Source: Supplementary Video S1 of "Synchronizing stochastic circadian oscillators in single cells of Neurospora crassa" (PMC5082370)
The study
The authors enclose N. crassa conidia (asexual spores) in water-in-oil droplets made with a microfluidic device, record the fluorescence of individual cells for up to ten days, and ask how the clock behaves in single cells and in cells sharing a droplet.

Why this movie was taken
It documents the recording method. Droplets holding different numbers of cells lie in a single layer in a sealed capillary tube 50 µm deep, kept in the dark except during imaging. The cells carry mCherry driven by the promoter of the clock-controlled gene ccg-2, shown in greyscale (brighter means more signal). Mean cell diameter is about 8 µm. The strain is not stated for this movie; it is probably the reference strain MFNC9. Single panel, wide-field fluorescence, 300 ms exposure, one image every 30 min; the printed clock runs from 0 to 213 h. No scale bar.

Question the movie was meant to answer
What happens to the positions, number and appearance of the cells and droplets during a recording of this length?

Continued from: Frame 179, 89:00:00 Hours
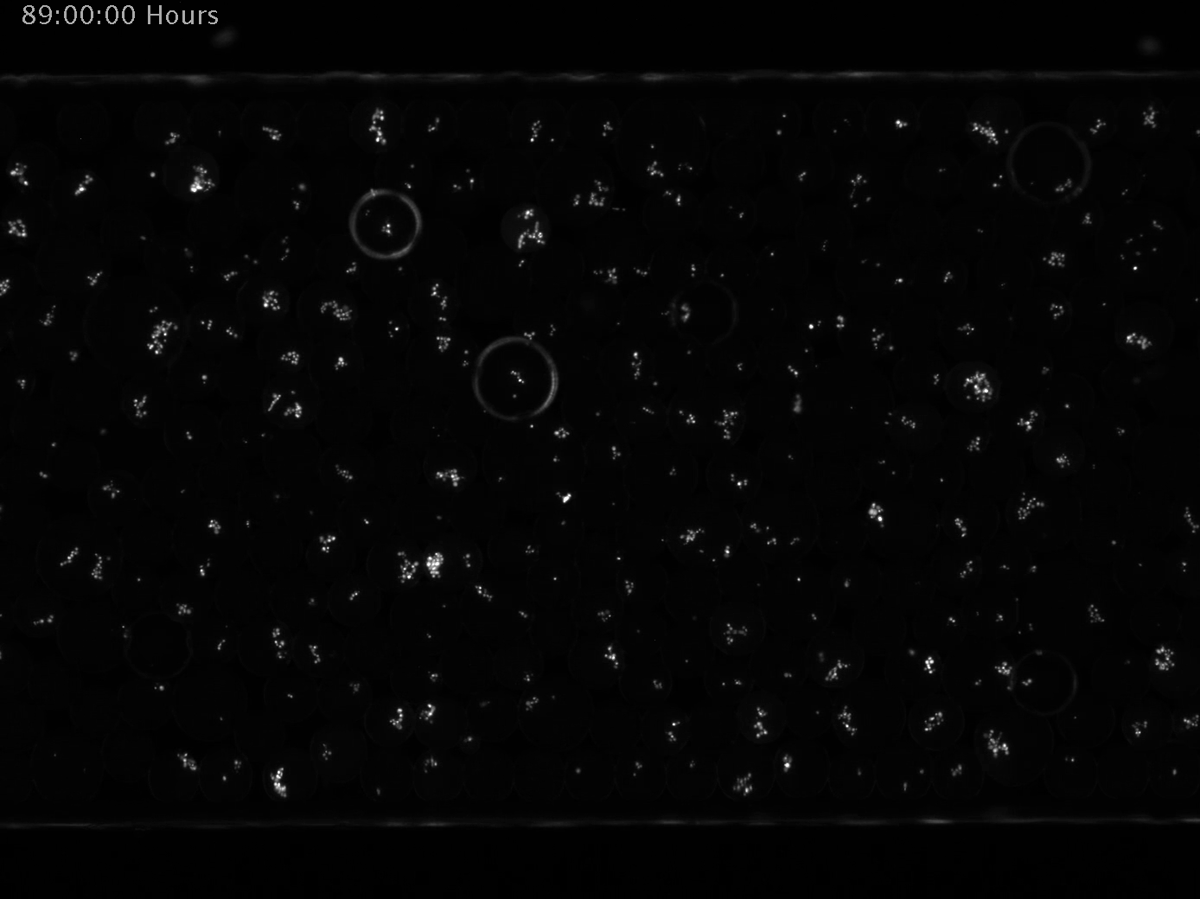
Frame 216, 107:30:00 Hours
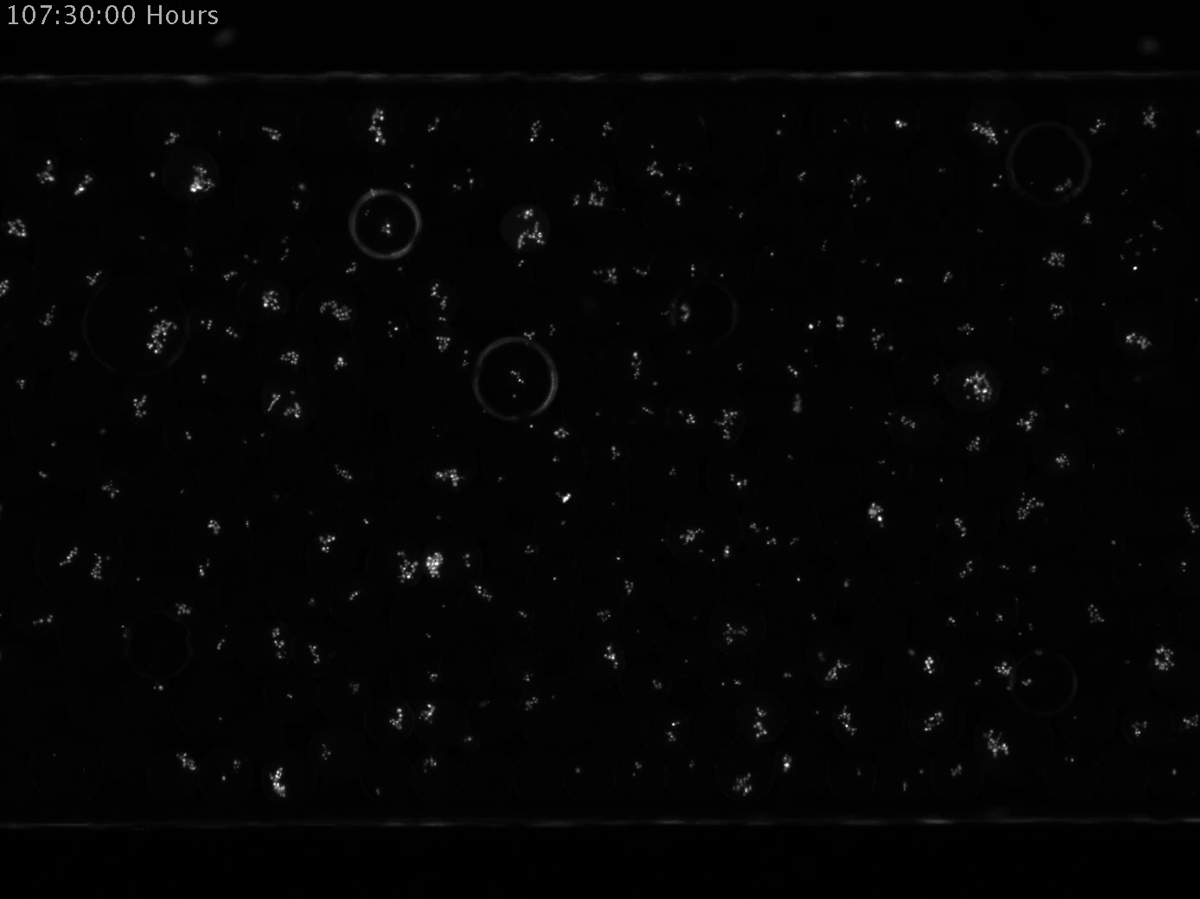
The conidia stay arrested past 107 h, but one clump now circles inside what is probably a single droplet. It is the upper of the two that entered at the left edge. From 89 to about 101 h it travels up, inward, down and back to its start, then begins a second lap, while its neighbours stay put. Conidia lack flagella, so flow must be moving them, probably circulation in the droplet or slow droplet rotation driven by oil or uneven interfacial tension. A lap of roughly 12 h does not match the 22 h clock. Some of this clump's movement that I called repacking at 89 h may have been this circling.

The large droplet farther inside gains a clearer rim while older rims fade and the illumination falls, so brighter light cannot explain it. mCherry released by a damaged cell may be collecting at its interface, though its clump shows no obvious cell loss and focus could contribute. Cells are about 18% dimmer than at 89 h, but the cell-free wall has dimmed by 16%, so almost none of this needs a change in ccg-2 output.

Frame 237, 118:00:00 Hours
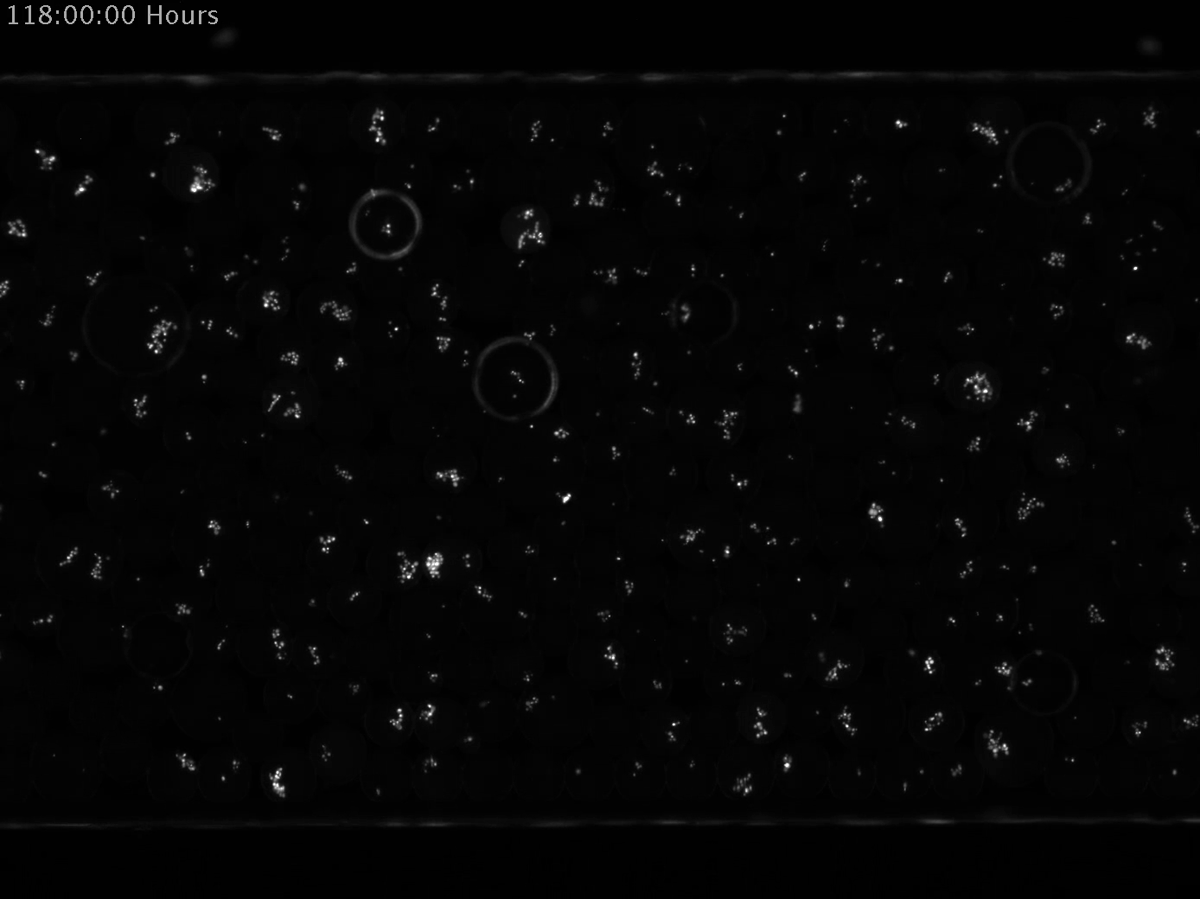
The conidia remain arrested near five days, compact and without germ tubes, while one clump keeps travelling around its droplet. From the inward side of its path near the left edge, the clump moves down, outward by about 113 h, up toward the wall by 116 h, then inward again, almost completing another lap by 118 h. The direction matches the first lap, and so does the pace of roughly 12 h. The clump also turns once on itself per lap, with the same end trailing and its cells in the same arrangement at the same point of each lap. The cells are therefore held together, and they move as if fixed to contents that turn as one body. This suits rotation of the droplet or its whole contents better than loose cells carried by a swirl. Neighbouring clumps stay put, so the drive is local; its cause remains unknown.

The large droplet's rim shows no clear further gain, giving no new support for continuing leakage. Cells are about 18% brighter than at 107.5 h, and the cell-free wall has brightened equally, so illumination rose and ccg-2 output need not have.

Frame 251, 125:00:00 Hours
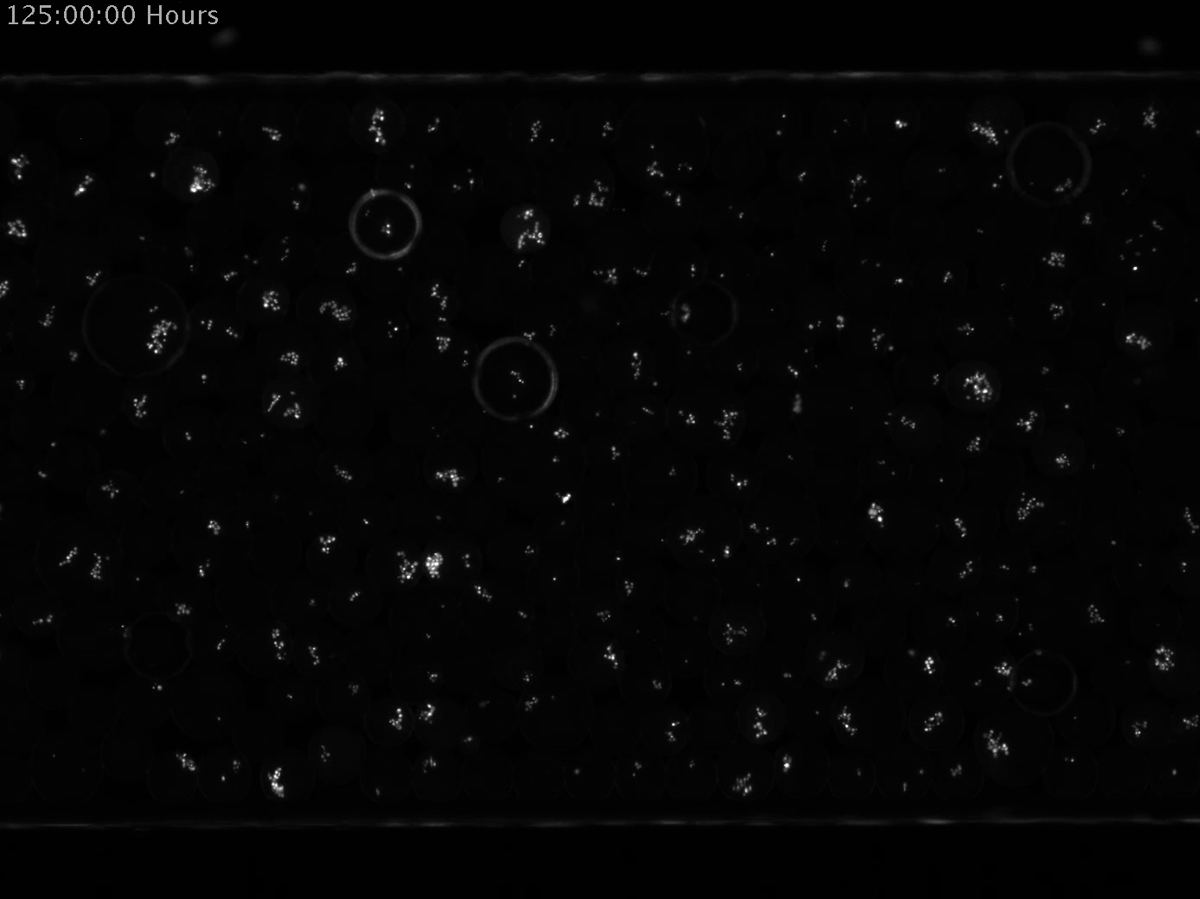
The conidia remain arrested at 125 h, more than five and a half nominal clock cycles in, with no germ tubes or added cells. The circling clump near the left edge is finishing its third lap since 89 h. It moves down until about 120.5 h, then outward, and by 125 h has turned up toward the wall. It reaches the outward side about 12 h after its last pass there, so the drive persists. The pace is fairly even, roughly one to two cell diameters per hour, which suits a steady slow rotation better than intermittent jolts. The clump turns with its path as before, while its neighbours stay put.

This flow probably adds little to mixing, because a small signalling molecule should diffuse across a droplet this size within minutes. Cells sharing a droplet could therefore exchange signals without it. mCherry shows only small changes shared with the cell-free capillary wall, so these frames add nothing for or against a rhythm.

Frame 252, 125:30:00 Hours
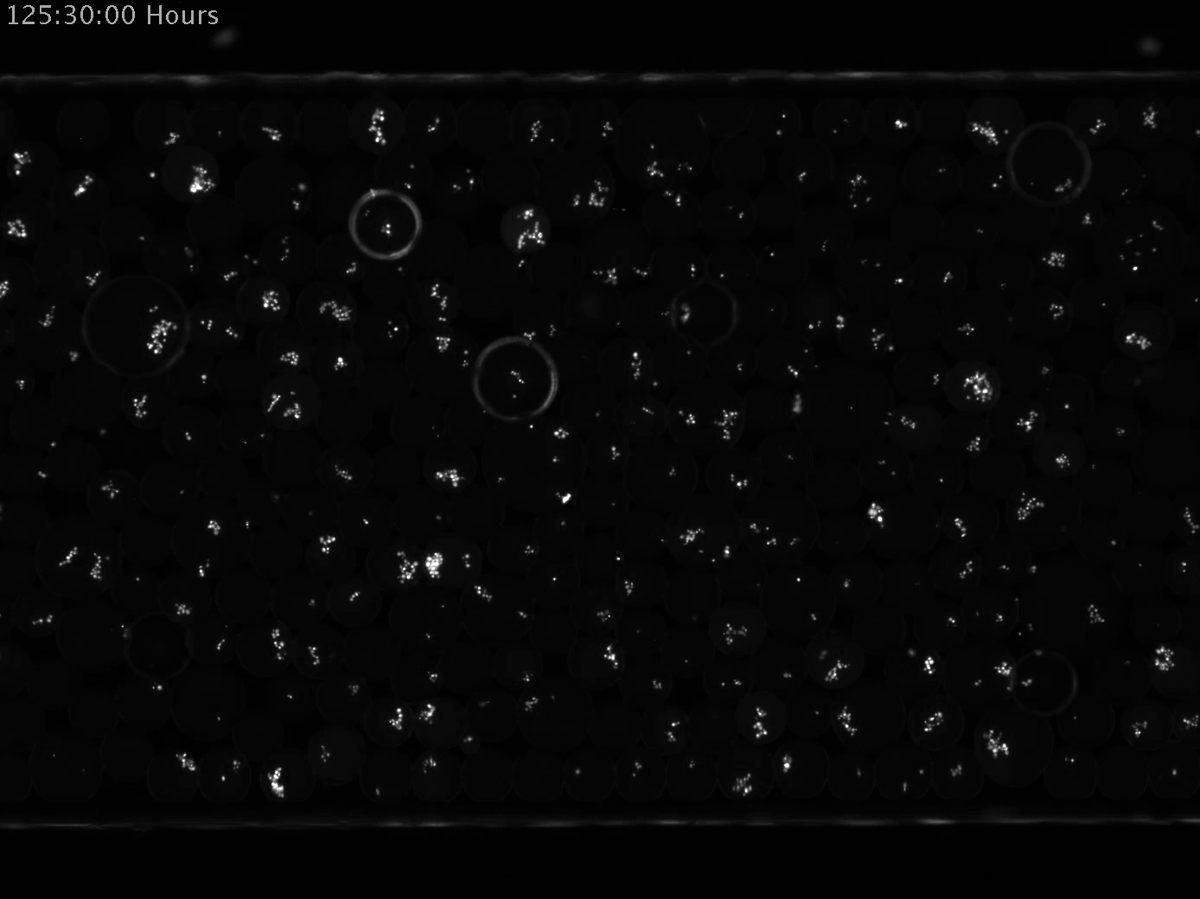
The conidia show no biological change over this half hour: they stay arrested, with number and grouping as before. Only the circling clump near the left edge clearly moves, continuing toward the upper wall and slightly inward, so the rotation in its droplet persists.

Everything in the field brightens in this single step: cells by about a third, droplet rims and the cell-free capillary wall by about as much. Reporter synthesis could not raise mCherry in every cell at once, and it could not brighten the wall, so the illumination or its detection stepped up. The sharper droplet outlines belong to the same step.

The brighter view shows faint haze filling several crowded droplets up to their edges, while many other droplets stay dark. Soluble mCherry in the medium would look like this, and the abrupt losses at 38, 54.5 and 62.5 h show that single conidia can supply it, although scattered cell light could contribute. The step makes the haze easier to see and is not a sign of new leakage.

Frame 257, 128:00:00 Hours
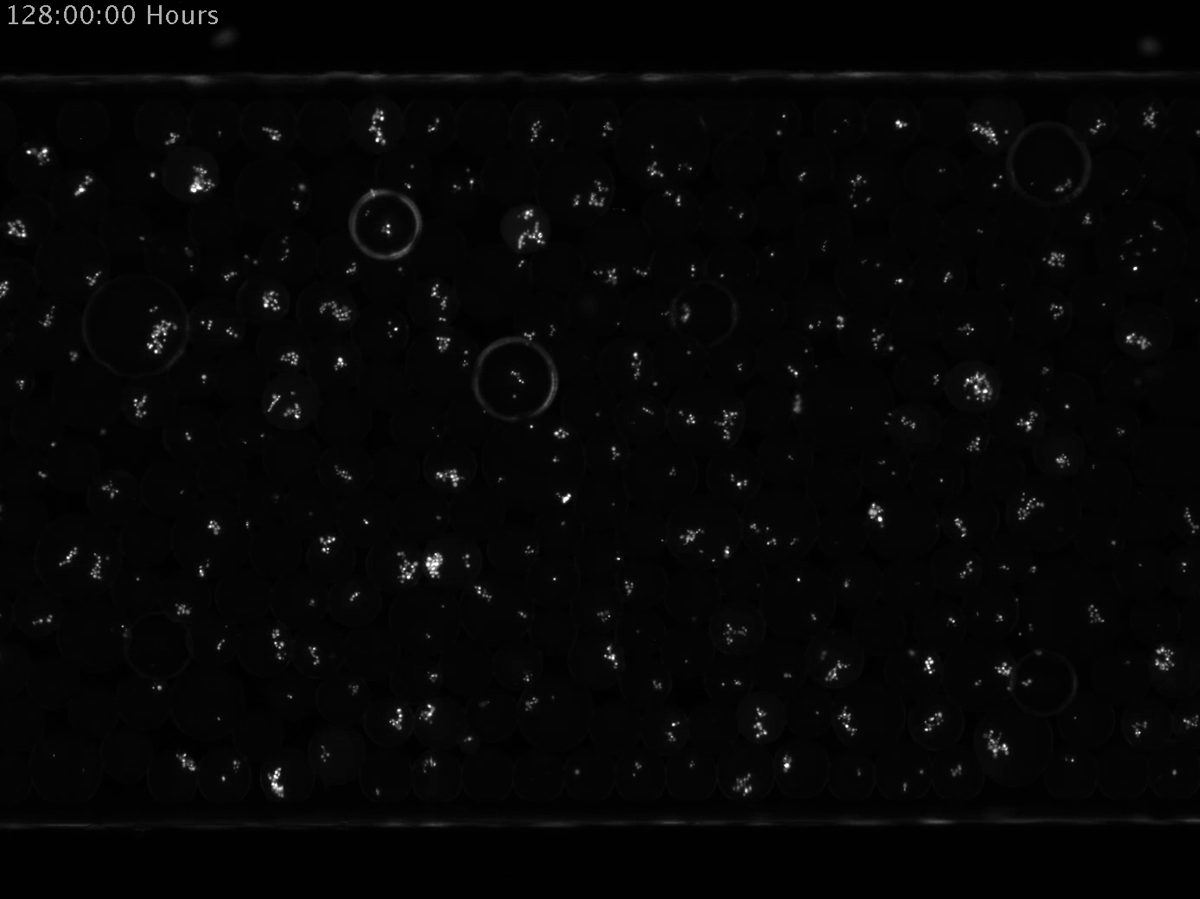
The arrested conidia remain compact and without germ tubes, and the clump near the left edge is now on its fourth lap since 89 h. The clump has reached the side nearest the upper wall and travels mainly inward, at an even pace of a little over one cell diameter per hour. Its long axis swings from roughly across the capillary toward along it, as in earlier laps. A clump turning as it orbits suits droplet contents rotating together better than loose cells drifting past one another. The neighbouring clumps stay in place.

Cells dim by about 12% field-wide, and so do the cell-free capillary wall, droplet outlines and the haze in crowded droplets. Part of the step at 125.5 h has therefore reversed, and this equal dimming of living and non-living structures again points to the illumination. It does not mean that mCherry is draining from many isolated droplets. Only 2.5 h have passed, and cells and wall change equally, so nothing here speaks to a ccg-2 rhythm.

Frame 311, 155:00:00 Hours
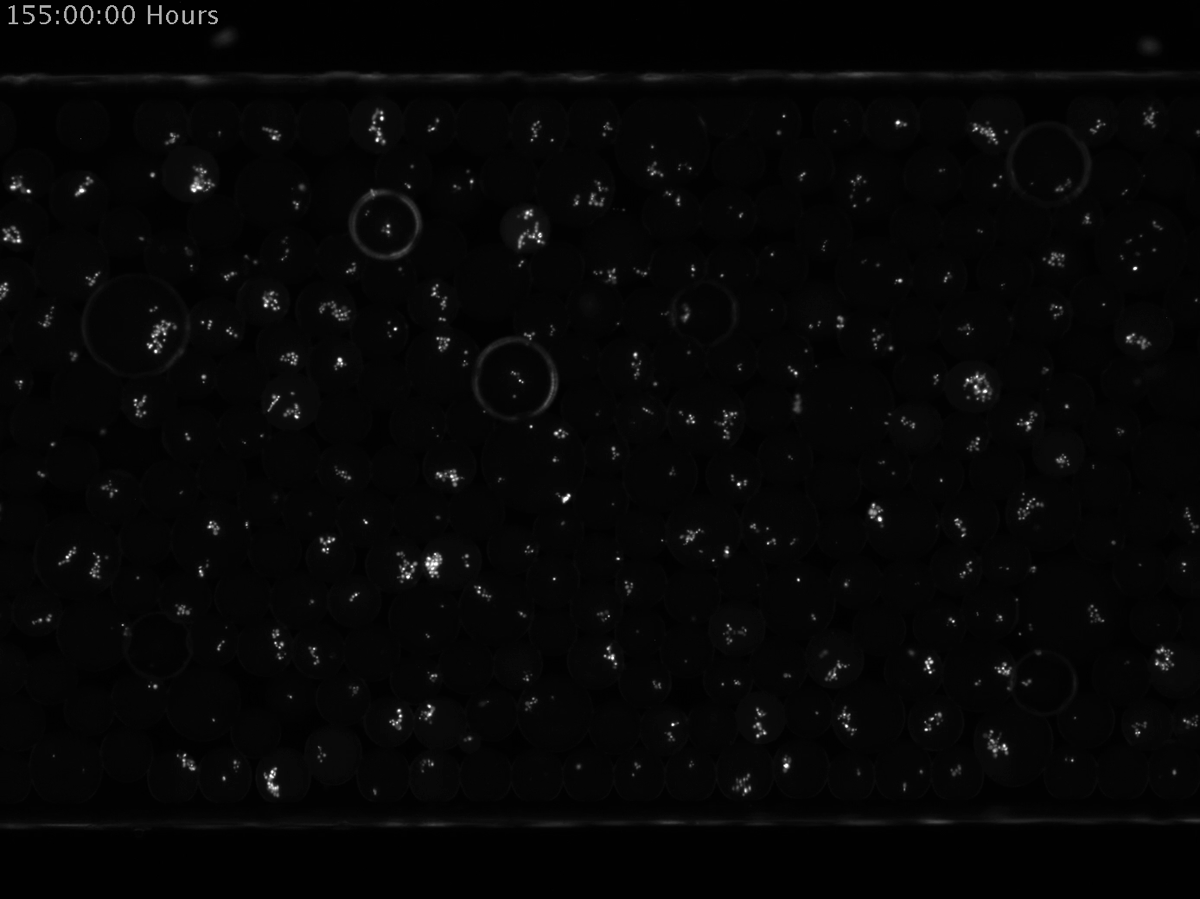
The conidia stay arrested through another 27 h, longer than one nominal clock cycle, with no germ tubes or evident division. Rotation still moves the clump near the left edge around its droplet, in the same direction throughout, with no reversal. Its pace is uneven: one lap takes about 11 h and the next about 7.5 h, then the clump covers only about half a lap after 146 h and hardly moves from 151 to 154 h. My earlier description of a fairly even pace does not hold over longer times. Changing interfacial tension or oil flow could be the cause, but neither is visible.

The clump just below, which had stayed put, shifts slightly outward and down after 150.5 h, and a few droplets near the lower left wall also move slightly outward. A small local repacking probably carries them, perhaps linked to the stall.

Single conidia still fail now and then: one in a small group near the right edge dims abruptly near 130 h. Across the field, cells lose about 7% while the capillary wall ends the interval unchanged, so most cells slowly lose mCherry, through bleaching or falling synthesis, with no shared circadian swing.

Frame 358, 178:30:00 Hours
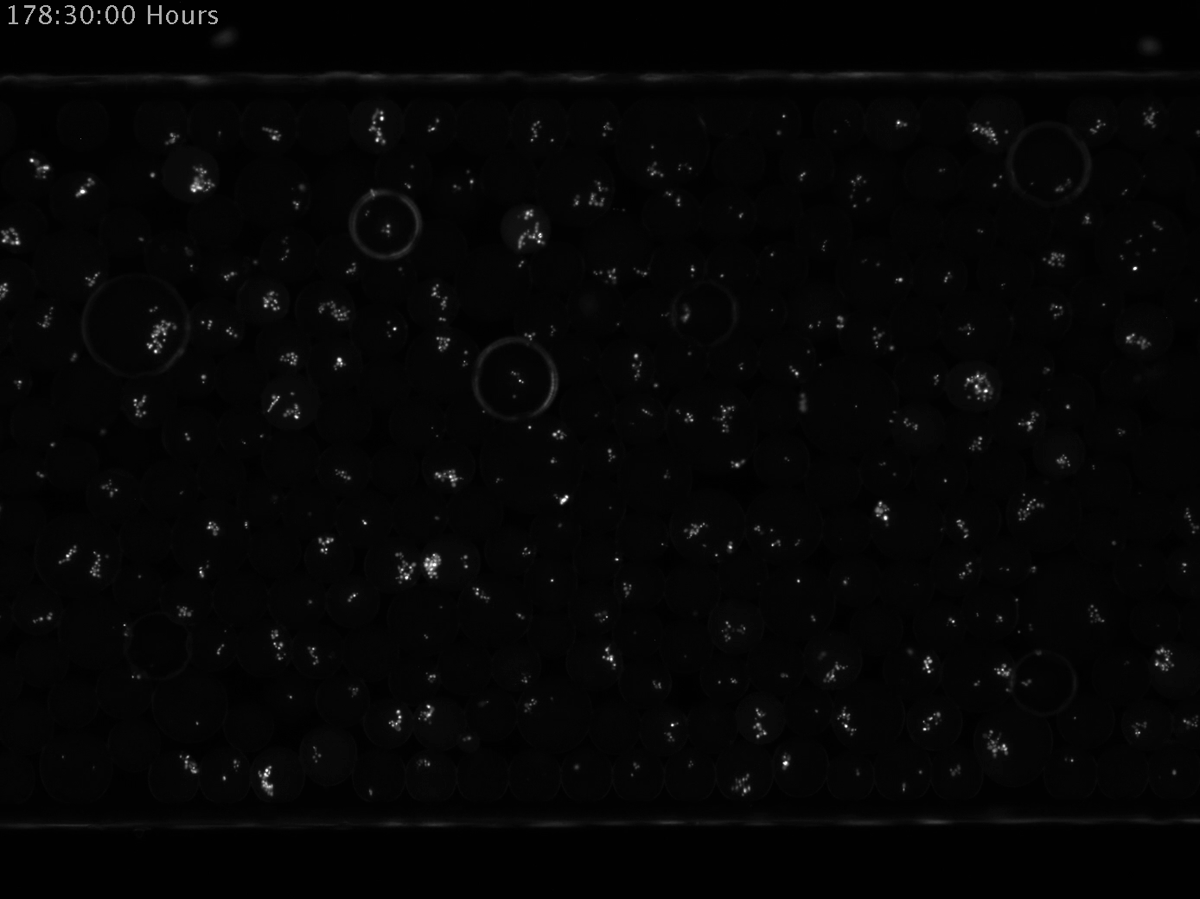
Two neighbouring droplets merge right of centre between 175.5 and 176 h, bringing three separate groups of conidia into one larger compartment. A droplet holding two groups and the smaller one below it, with a few cells, are replaced by one wide outline with all three groups inside. The surrounding droplets shift by up to about a cell diameter or two as they pack around it. These cells now share medium, so their history as separate populations ends here.

The conidia otherwise remain arrested, with no germ tubes or evident division. The clump near the left edge circles faster, about three and a half laps of roughly 6.5 h in the same direction. So variable a lap time argues further against any link to the circadian clock.

Cells dim by about 18%, the cell-free wall by 12%, so most cells are losing some mCherry beyond the fall in illumination. Single conidia also fail abruptly, one near 166 h and one near 173 h. One conidium near the right edge stands out because it has kept its brightness since the start while its neighbours faded.

